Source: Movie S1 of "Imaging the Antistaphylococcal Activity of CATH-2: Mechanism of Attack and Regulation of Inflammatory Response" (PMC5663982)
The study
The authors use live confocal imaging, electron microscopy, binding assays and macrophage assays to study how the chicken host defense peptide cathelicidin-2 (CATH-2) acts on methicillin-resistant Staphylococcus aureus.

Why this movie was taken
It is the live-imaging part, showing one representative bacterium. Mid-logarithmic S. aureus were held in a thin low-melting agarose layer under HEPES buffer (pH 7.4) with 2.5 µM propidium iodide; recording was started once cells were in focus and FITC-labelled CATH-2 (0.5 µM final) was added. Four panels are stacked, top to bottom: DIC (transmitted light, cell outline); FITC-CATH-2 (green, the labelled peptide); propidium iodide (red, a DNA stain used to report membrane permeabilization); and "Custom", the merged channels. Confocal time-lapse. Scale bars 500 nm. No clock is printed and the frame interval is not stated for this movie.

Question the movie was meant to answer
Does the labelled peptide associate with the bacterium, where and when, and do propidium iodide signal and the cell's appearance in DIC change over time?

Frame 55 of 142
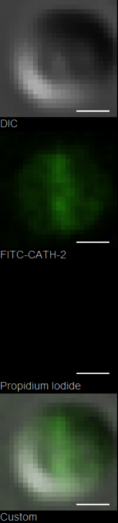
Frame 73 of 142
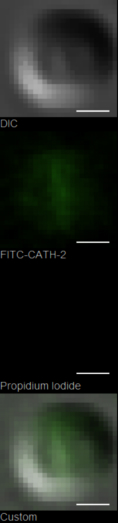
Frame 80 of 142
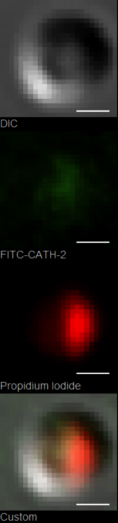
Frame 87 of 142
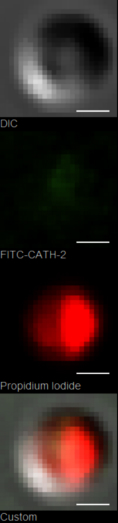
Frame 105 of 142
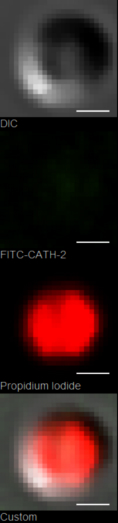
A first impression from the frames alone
The peptide band condenses into a compact, brighter patch as the barrier fails. Seen: the septal FITC-CATH-2 band had dimmed for about 20 frames. By frame 77 it is a short patch, brighter than the faded band at frame 73. The earlier notes place the change at frames 75 to 76, before dye is detectable. Bleaching cannot brighten a patch, so bound peptide or its fluorescence must be reorganized. Inference: septal membrane carrying peptide may collapse or retract into a fold, or peptide may gather cooperatively at a lesion. Depolarization could also brighten FITC by neutralizing an acidic wall environment, since FITC is pH-sensitive, but that alone would not shorten the band. This is the best candidate for a structural step immediately before permeabilization.

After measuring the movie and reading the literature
Peptide stripe shrinks to a spot near leakage
In both filmed staphylococci that carried a stripe of labelled antimicrobial peptide across the middle, the stripe shortened to a compact spot within about two frames (16 seconds) of a leak-reporting dye first appearing, but the spot brightened in only one of them and its cause is untested.

What cannot be tested comes first: there is no membrane dye, z-stack, pH-insensitive label or label-only control, so the compartment of the patch and its cause are inference.

What is seen is real. Labelled CATH-2 marks the division septum of the S1 cell as a stripe about 1.2 um long, fading from about frame 45. The middle/ends ratio drifts from frame 73 and jumps at 76, reaching 3.6 at 77 against 1.16 +/- 0.11 in intact frames. Half-maximum length falls to 0.56 um with little change in width. The middle rises 55% above its minimum, 32% above frame 73, but stays below the earlier plateau, and the cell has by then lost about 45% of its green. The share of signal inside the spot does not rise, so loss elsewhere is as important as gathering. DIC steps and dye first shows at frame 77; the red panel is clipped at zero, so the one-frame lead over dye is an upper limit.

Neighbours stay flat at those frames, which argues against stage-wide focus change; tilt of this one cell is not excluded. The patch precedes visible red, so it is not bleed-through.

Movie S2 is the same recording and adds three dye-positive cells. Band to spot occurs in 2 of 2 banded cells, but brightens in 1 of 2; the other dims gradually. Of the two without a band, one gains an intense focus, 20 to 150, starting two frames before clear dye, and one brightens diffusely, after its DIC began to change. A fifth cell shrinks late with faint dye and no evident spot. The spot lies about 0.2-0.4 um from the dye centroid. Thus the evidence supports redistribution of peptide around failure of the membrane, not a uniform condensation step that comes first.

Uptake at or through the failing membrane fits the net gains, the intracellular immunogold and the group's E. coli order of events. A septal fold fits the held midcell signal and the mesosomes, at higher doses. A pH or dequenching contribution is possible.

Fig 2A and 2C show the patch at 617 s; the passages read do not mention it, and Fig 2B's half-cell means hide it. The nearest opened study is daptomycin moving from the S. aureus septum to membrane spots before collapse; abrupt LL37 uptake with shrinkage is known in E. coli. The B. subtilis LL-37 study could not be opened. What is left as new is the timing and shape in two banded cells: a modest new case of a known kind.

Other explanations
1. Local tilt or focus change of the shrinking cell, about 0.15: not testable without z. Stage-wide focus is argued against by flat green and DIC in neighbours at f74-80 (3 groups) and f41-47 (2 doublets); this was not tested in the same way for the other two deaths.
2. Bleaching plus noise, under 0.03: cannot raise the middle 55%; the ratio at f77 is about 23 SD above intact frames.
3. PI bleed-through, under 0.02: spot present at f76 with red at zero; green fades as red rises.
4. FITC brightening by pH or dequenching, about 0.2 as a contributor to brightness: untested; would not itself shorten a band.
5. Preferential loss of peptide from the ends: partly true (integral -45%), and may suffice for the centre cell, whose spot never brightens; insufficient for S1, where the middle gains.
6. Out-of-plane peptide entering the slice: not excluded.
Later fading could be release, bleaching or quenching by PI; FITC-peptide quenching by PI was examined by lifetime imaging in yeast.

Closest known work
NEAREST OPENED: PMC7081307 (passages): labelled daptomycin binds the S. aureus septum, later disperses over the membrane and gathers with FtsW in membrane spots, ending in membrane collapse and shrinkage. Same: septum first, spots later, shrinkage. Differs: lipopeptide, minutes, dispersal before spots, not aligned to dye entry. LEFT AS NEW: the seconds-scale alignment of a cathelicidin band shortening with first dye entry, in 2 of 2 banded cells; it is already visible in Fig 2A/2C of the source.
PMC5021996 (passages): same peptide, E. coli; septal preference, cytoplasmic signal before PI; no band-to-spot step in the passages read.
PMC6298785 (passages): labelled LL37 jumps into single E. coli in step with shrinkage; lasting whole-cell gain.
PMC5509375 (passages): LL-37 band starts at the E. coli septum and spreads, the opposite shape change.
PMC6737244 (passages): labelled cathelicidin B22 enters S. aureus cytoplasm without killing.
PMC5333355 (passages): FITC-PuroA in Candida; entry before PI, local PI entry, shrinkage.
PMC13420454 (passages): permeabilized E. coli absorb peptide and deplete the surroundings.
NOT OPENABLE: PMC3625923 (LL-37 on B. subtilis, the likeliest earlier report), PMC3080975, PMC4733415. Novelty against these is untested.

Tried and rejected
S2 right-hand cell as an independent repeat: rejected, same cell. Stage-wide focus, bleed-through, duplicated frames, bleaching: rejected for S1. Patch marks the PI entry site: not supported. 'Abrupt peptide step before dye in every dying cell': withdrawn; the centre cell dims gradually and the lower-right cell's DIC moves first. 'Cells not dying show no step': narrowed; the upper-left upper partner loses green, +10 to -5, over f57-63 as its neighbour takes up peptide, and the lower-right upper partner falls 4.4 to about -1 after f122. This may be depletion, but the background is distant and uneven. Cell labels in a check were misplaced ('UL_upper' held the lower cell), corrected in a check.

